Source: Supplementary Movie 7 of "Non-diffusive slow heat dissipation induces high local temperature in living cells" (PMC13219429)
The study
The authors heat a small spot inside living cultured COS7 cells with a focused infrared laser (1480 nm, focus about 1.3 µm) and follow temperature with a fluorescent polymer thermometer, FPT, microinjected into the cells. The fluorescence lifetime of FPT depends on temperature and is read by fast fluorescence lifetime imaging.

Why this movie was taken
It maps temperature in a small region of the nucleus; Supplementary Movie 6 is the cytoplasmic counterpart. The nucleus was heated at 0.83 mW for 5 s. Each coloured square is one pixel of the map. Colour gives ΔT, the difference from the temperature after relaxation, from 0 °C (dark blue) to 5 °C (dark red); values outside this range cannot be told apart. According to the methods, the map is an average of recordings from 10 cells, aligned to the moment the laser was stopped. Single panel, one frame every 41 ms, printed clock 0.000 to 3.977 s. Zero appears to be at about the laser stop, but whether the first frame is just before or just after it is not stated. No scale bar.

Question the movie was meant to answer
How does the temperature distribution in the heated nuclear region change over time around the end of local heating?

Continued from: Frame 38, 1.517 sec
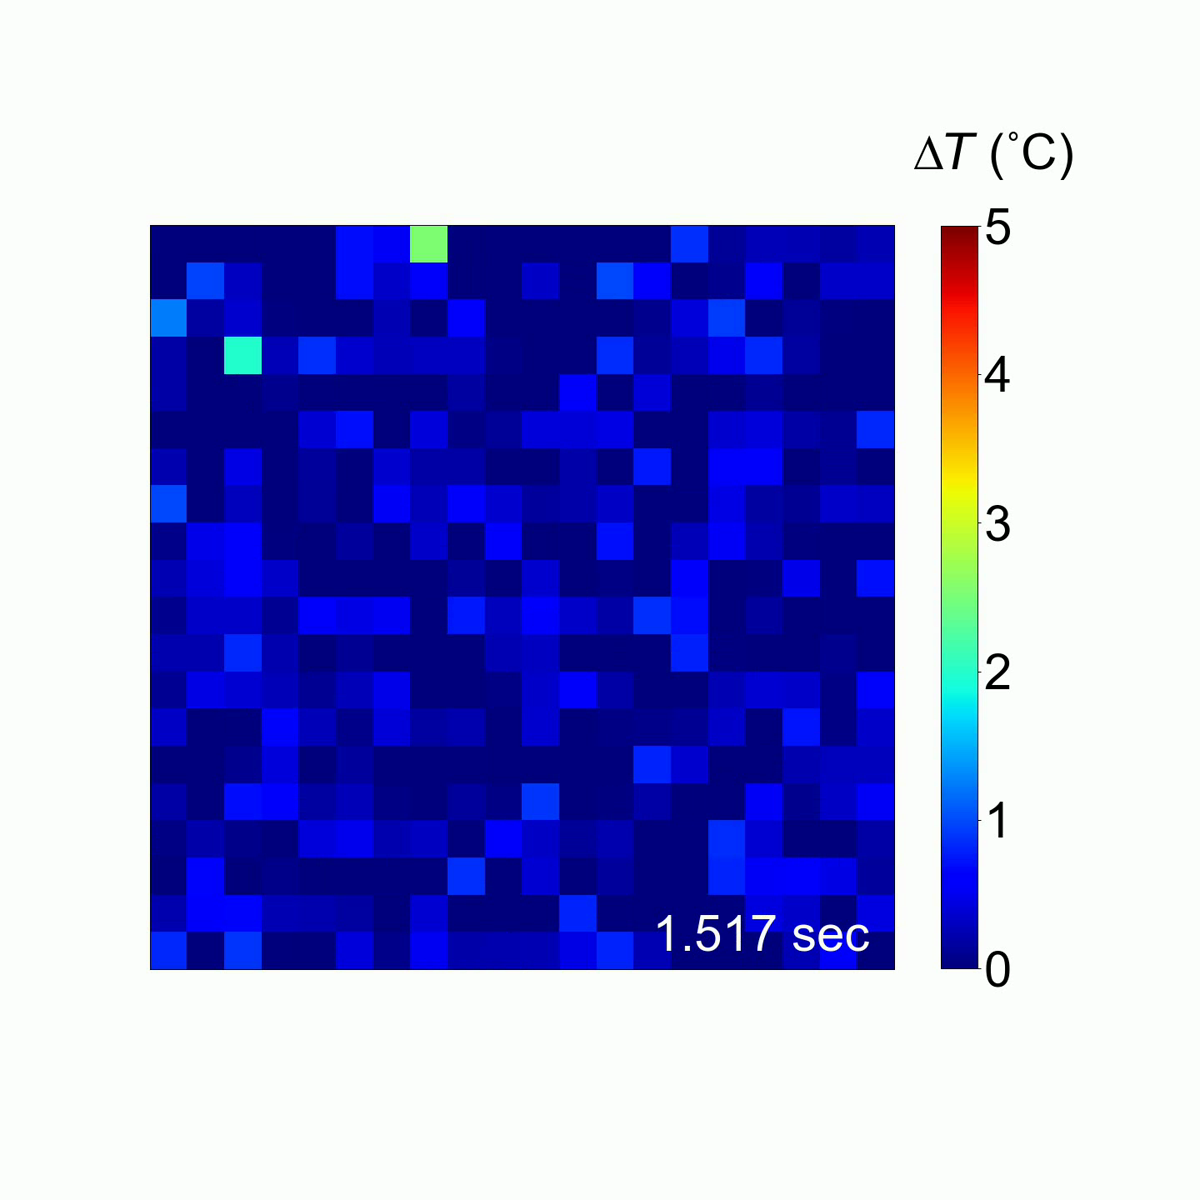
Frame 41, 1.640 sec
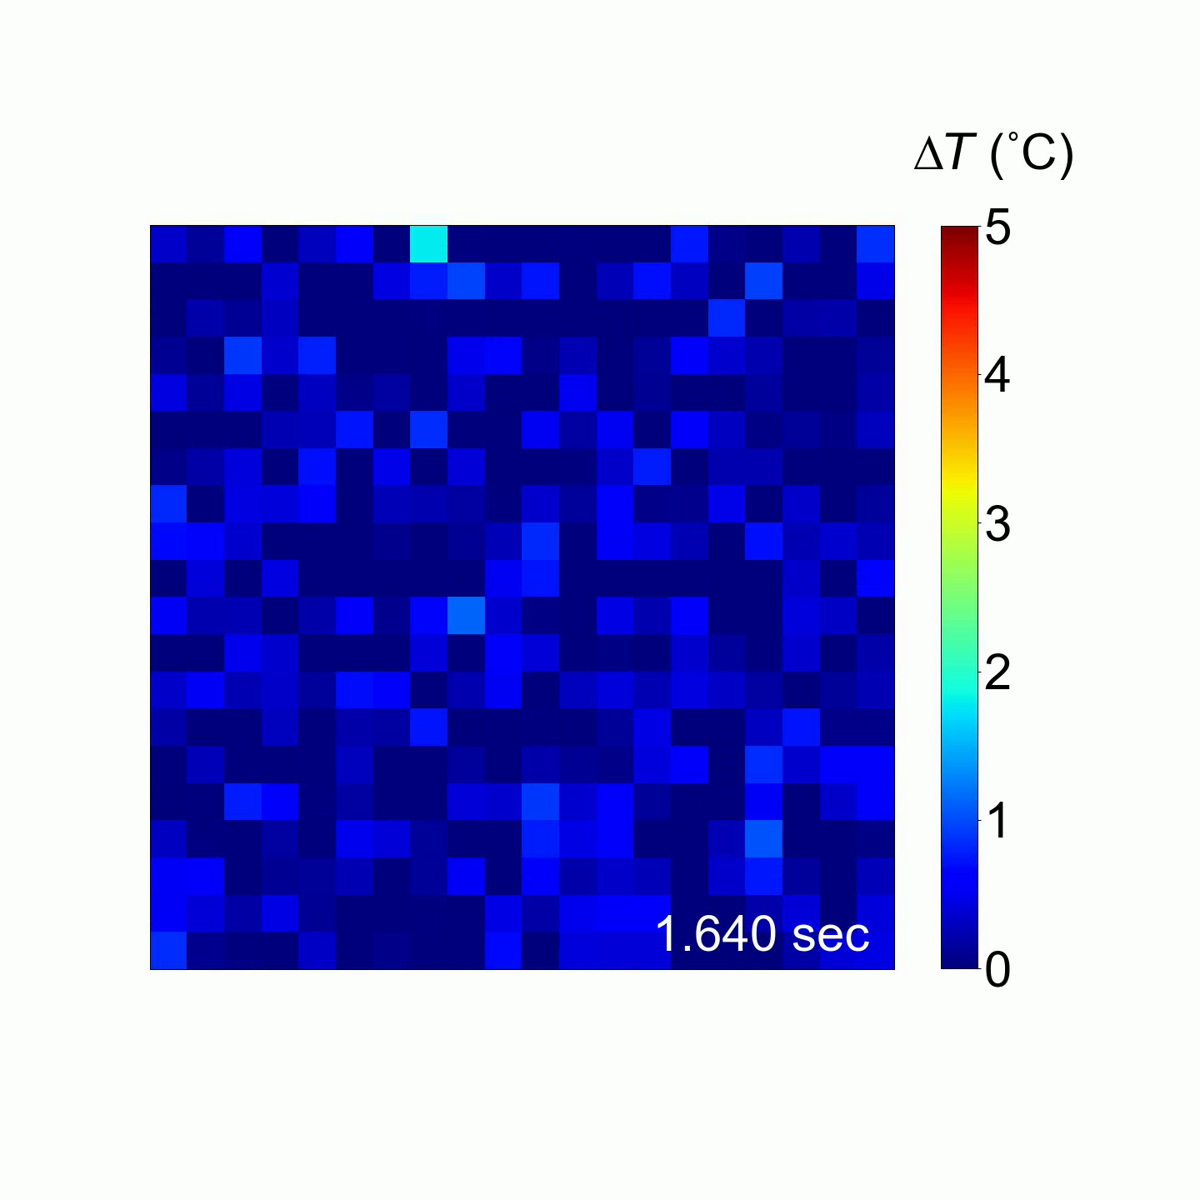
The nucleus remains near its relaxed temperature, with no cooling or rewarming large enough to measure over these 0.12 s. Near the focus, a single spot reads about 1.1–1.2 °C in each new frame, with a few neighbours near 0.5–0.8 °C. The warmest one shifts each time and peripheral spots reach similar or higher values, which is what lifetime noise does and says nothing for or against weak heat beneath it. Averaged, the heated nucleoplasm still lies about 0.15 °C above the periphery, itself near 0.1 °C, so a weak local tail probably persists.

The peripheral spot that had climbed to 2 °C drops to about 0.4 °C within one frame, then returns to near 1 °C. This supports my reading of its rise as noise, perhaps around a small reference error. The persistently high edge spot slips from 2.5 to about 1.8 °C, within its earlier fluctuations, so I would not call that cooling.

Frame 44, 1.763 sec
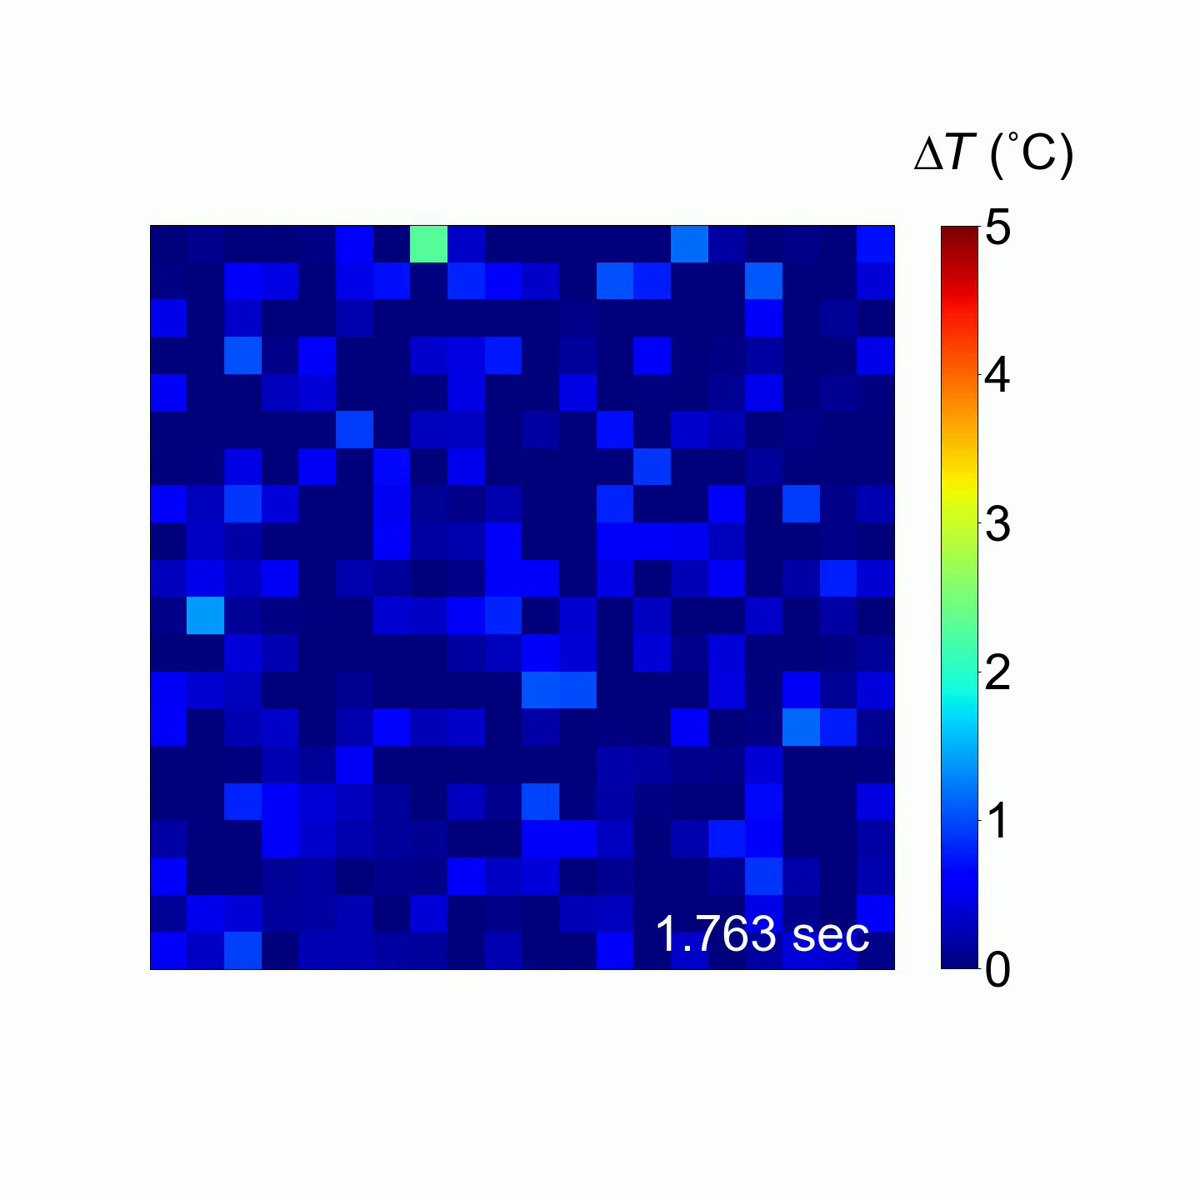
The nucleus stays near its relaxed temperature, with no cooling or rewarming large enough to measure over these 0.12 s. Near the focus, a small group reads about 0.5–0.9 °C at 1.681 s. One spot there reaches about 1.2 °C at 1.722 s, then falls to roughly 0.6 °C by 1.763 s, when two adjoining ones slightly off centre read about 1 °C. Peripheral nucleoplasm shows isolated values up to about 1.5 °C, so no single spot stands out from lifetime noise. The heated nucleoplasm as a whole still averages about 0.15 °C more than the periphery.

The timing says something about the process. A single decay over roughly 0.2 s from the 2–2.5 °C present at 0.123 s would by now have left about a thousandth of a degree. The local signal instead slowed as it shrank, so it combines faster and slower steps, such as heat release together with gradual FPT exchange, or a broad range of rates. The high edge spot returns to about 2.3 °C, again arguing against stored heat.

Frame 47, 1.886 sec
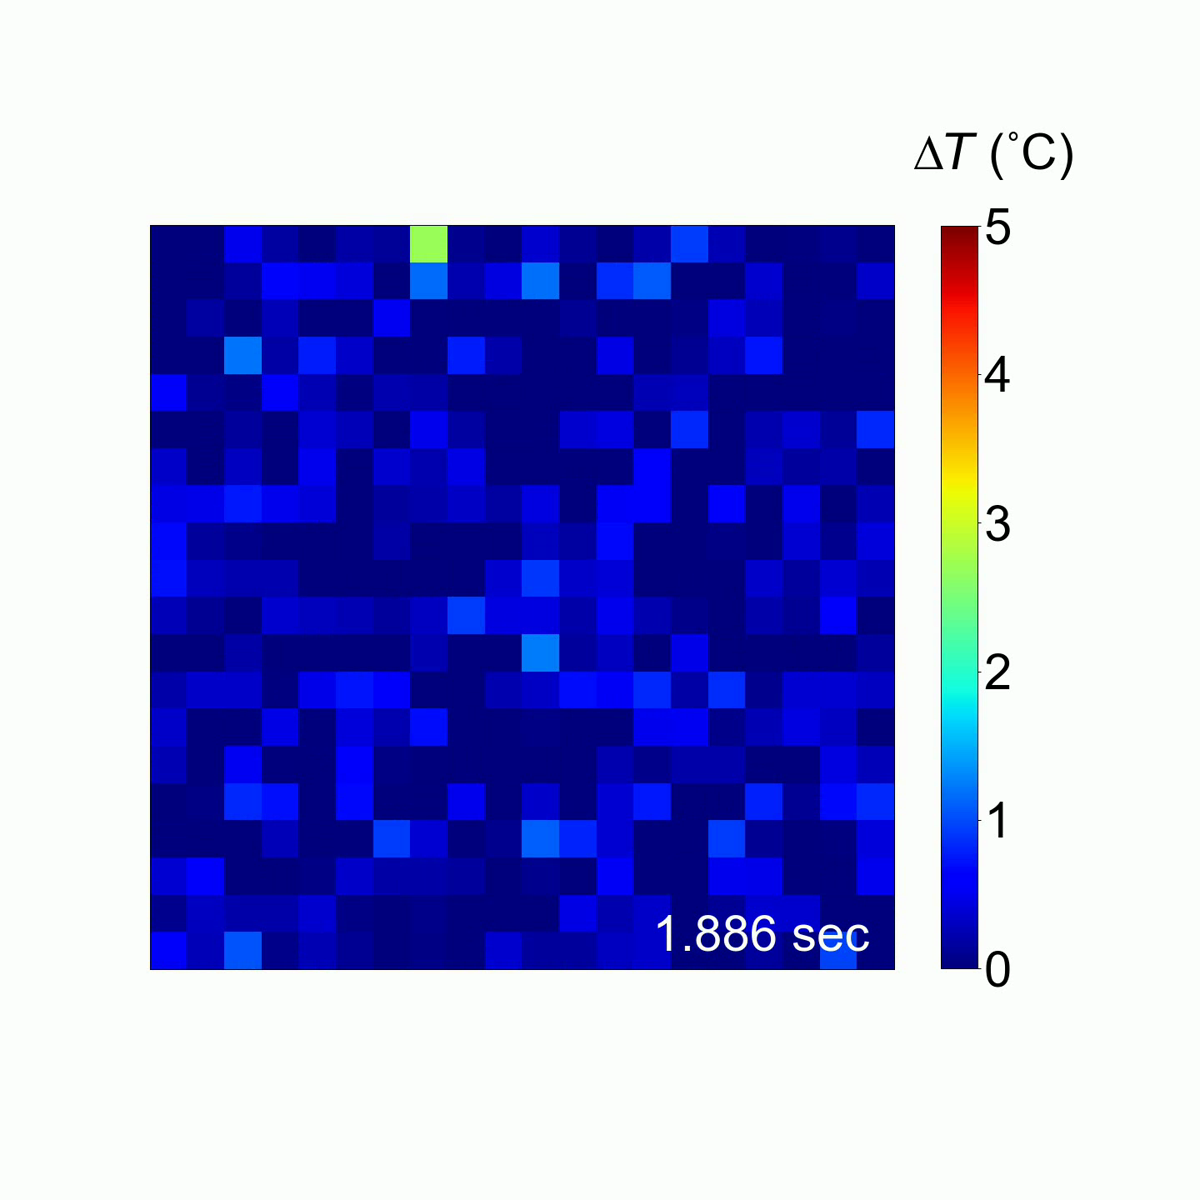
The nucleus stays near its relaxed temperature, with no cooling or rewarming large enough to measure over these 0.12 s. Near the focus, several spots read about 0.5–0.8 °C at 1.804 s, one reaches about 1.3 °C at 1.845 s, and by 1.886 s a loose group reads about 0.9–1.2 °C. Peripheral nucleoplasm reaches similar values, so these are mostly lifetime noise. The heated nucleoplasm averages roughly 0.1 °C above the periphery, close to the limit of what three frames can show.

The mapped nucleoplasm also shows no broad delayed rise, so there is no sign here of the cell generating measurable heat of its own after the 5 s exposure. That is what conduction estimates predict: heating calculated for single cells falls up to five orders of magnitude below what luminescent thermometers have reported, a gap still unresolved (PMC7242542). The high edge spot wanders between about 2.0 and 2.7 °C without decaying, again unlike stored heat.

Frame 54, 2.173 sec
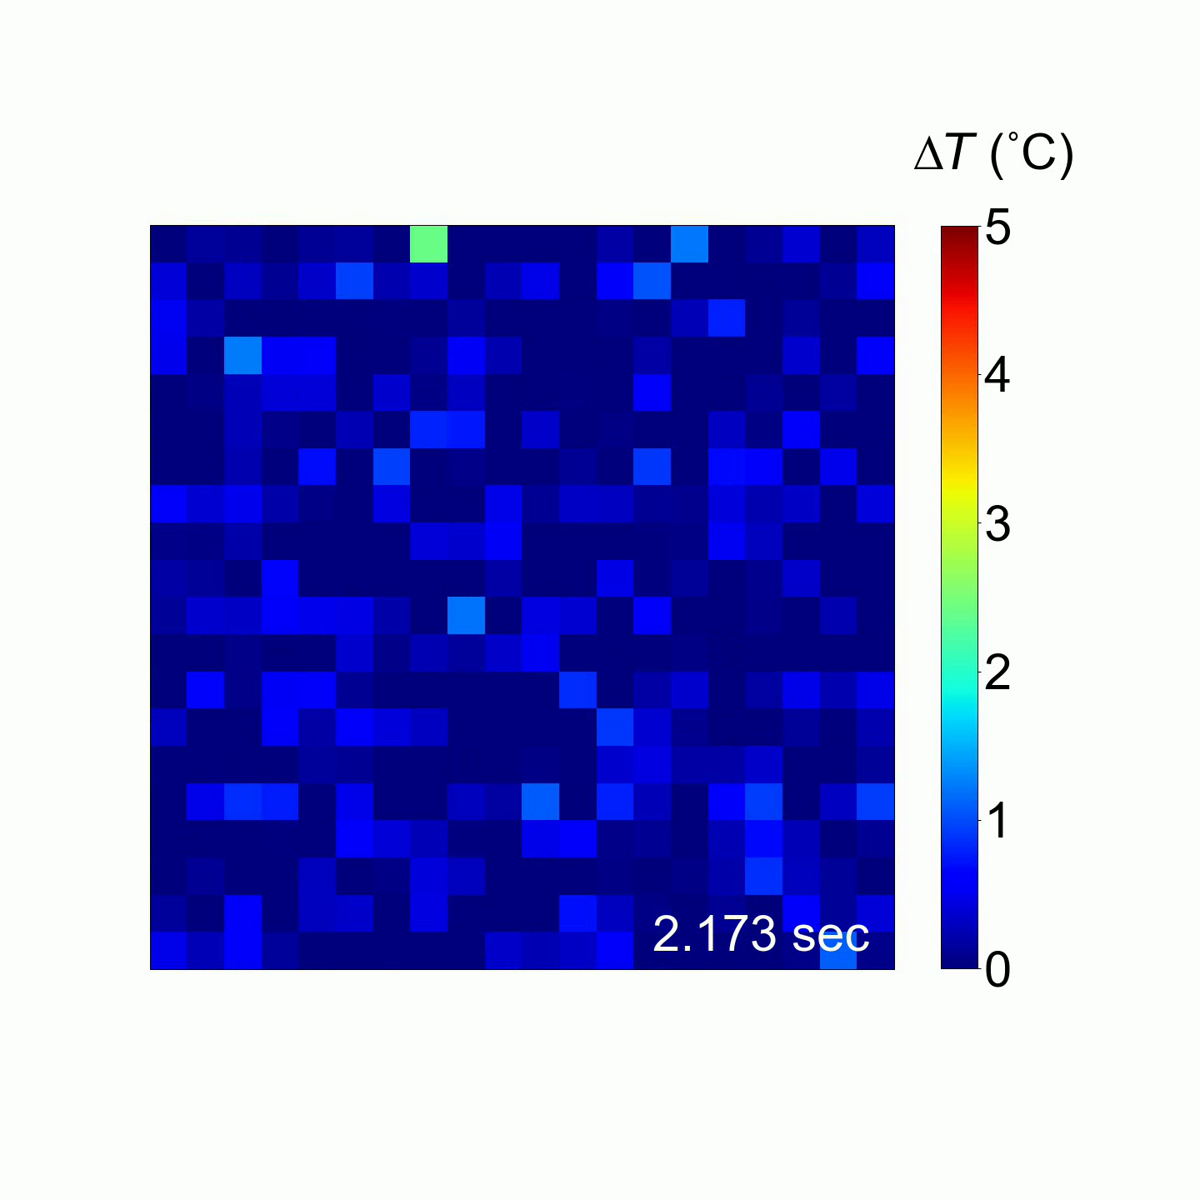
The nucleus stays near its relaxed temperature and the local excess is now hardly measurable. Averaged over these 0.29 s, the heated nucleoplasm lies only about 0.05 °C above the periphery, no more than many equally sized patches elsewhere, and the periphery itself is down to about 0.08 °C. The slow local signal, whether retained heat or altered FPT, has thus faded into the noise at about 2 s.

One spot just off the focus reads about 0.8–0.9 °C at 1.968 and 2.091 s and 1.2 °C at 2.173 s, but lies between 0 and about 0.7 °C in the frames between. It is weak evidence for retained heat, because its immediate neighbours mostly stay low and a peripheral spot far from the focus recurs at about 1.2–1.4 °C. A small reference error plus lifetime noise explains both. Away from the focus, two touching spots reach about 1.4 °C at 1.927 s and are gone one frame later, so small warm groups can also arise by chance.

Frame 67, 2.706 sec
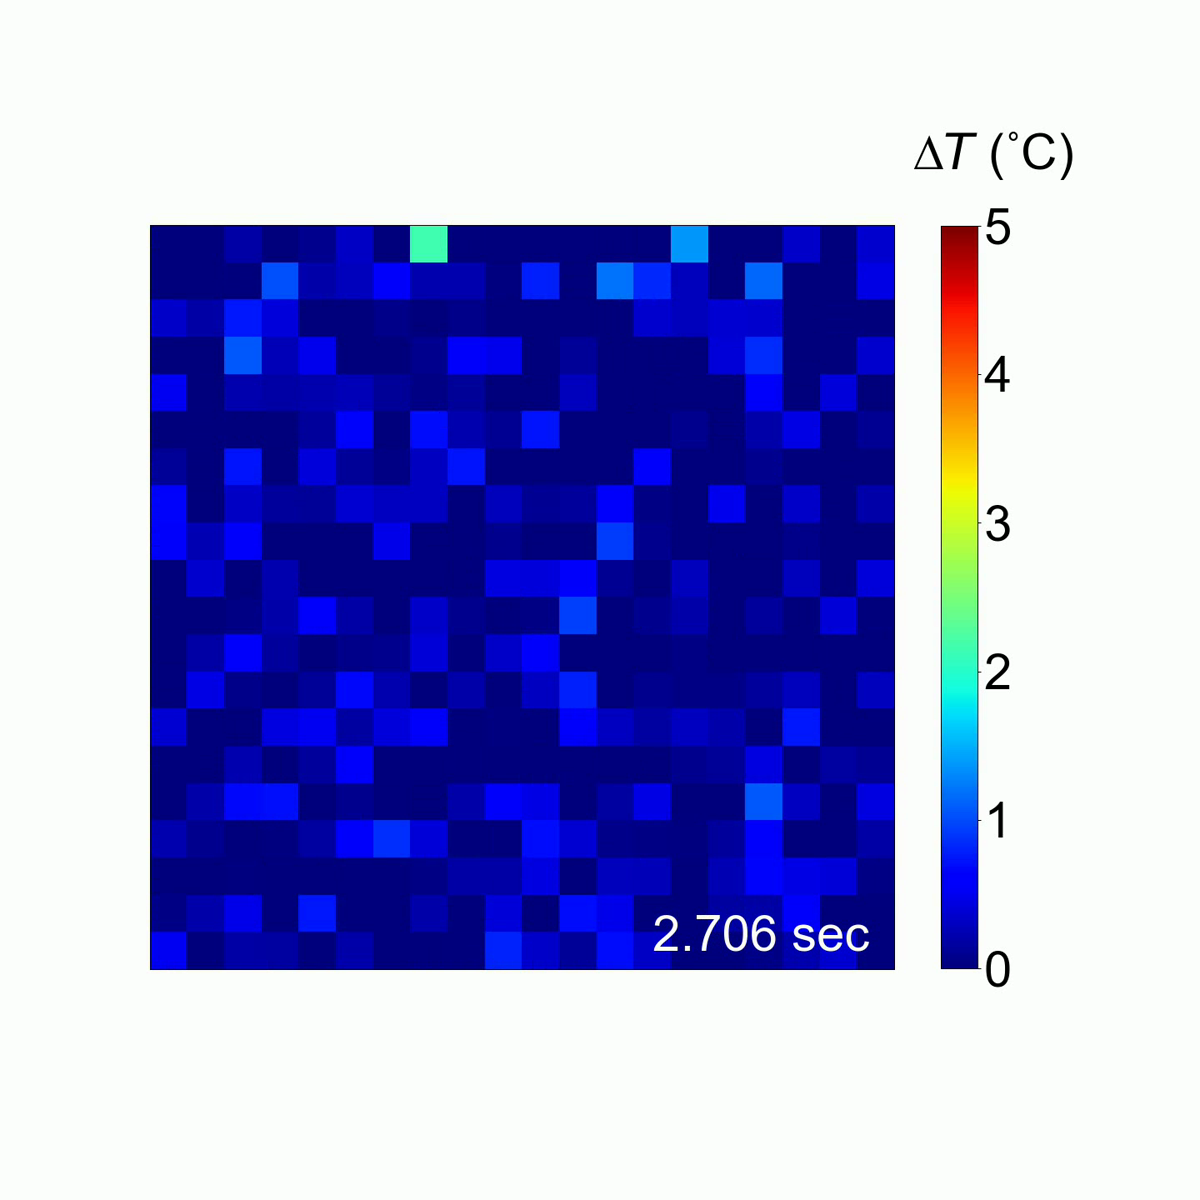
The nucleus stays near its relaxed temperature, with only a very slow, broad approach to zero left. The share of the map reading zero, about 44–49%, is somewhat higher than before 2 s, and the periphery averages about 0.07 °C. The heated nucleoplasm no longer differs from other equally sized patches. The spot just off the focus that I flagged last time reads about 1.3 °C at 2.337 s and 1.5 °C at 2.501 s, about 0.5–0.9 °C in most other frames, and near zero by 2.706 s. Retained heat or slow FPT recovery should fade steadily, so this recurrence is better explained by lifetime noise around a small reference error. A peripheral spot also recurs at about 1 °C or a little more in many frames.

If the reference was taken from these late seconds, near-zero ΔT is partly built in. Cooling below the reference would be hidden, because negative values are shown as zero. The high edge spot wanders between about 1.6 and 2.7 °C without a clear decay.

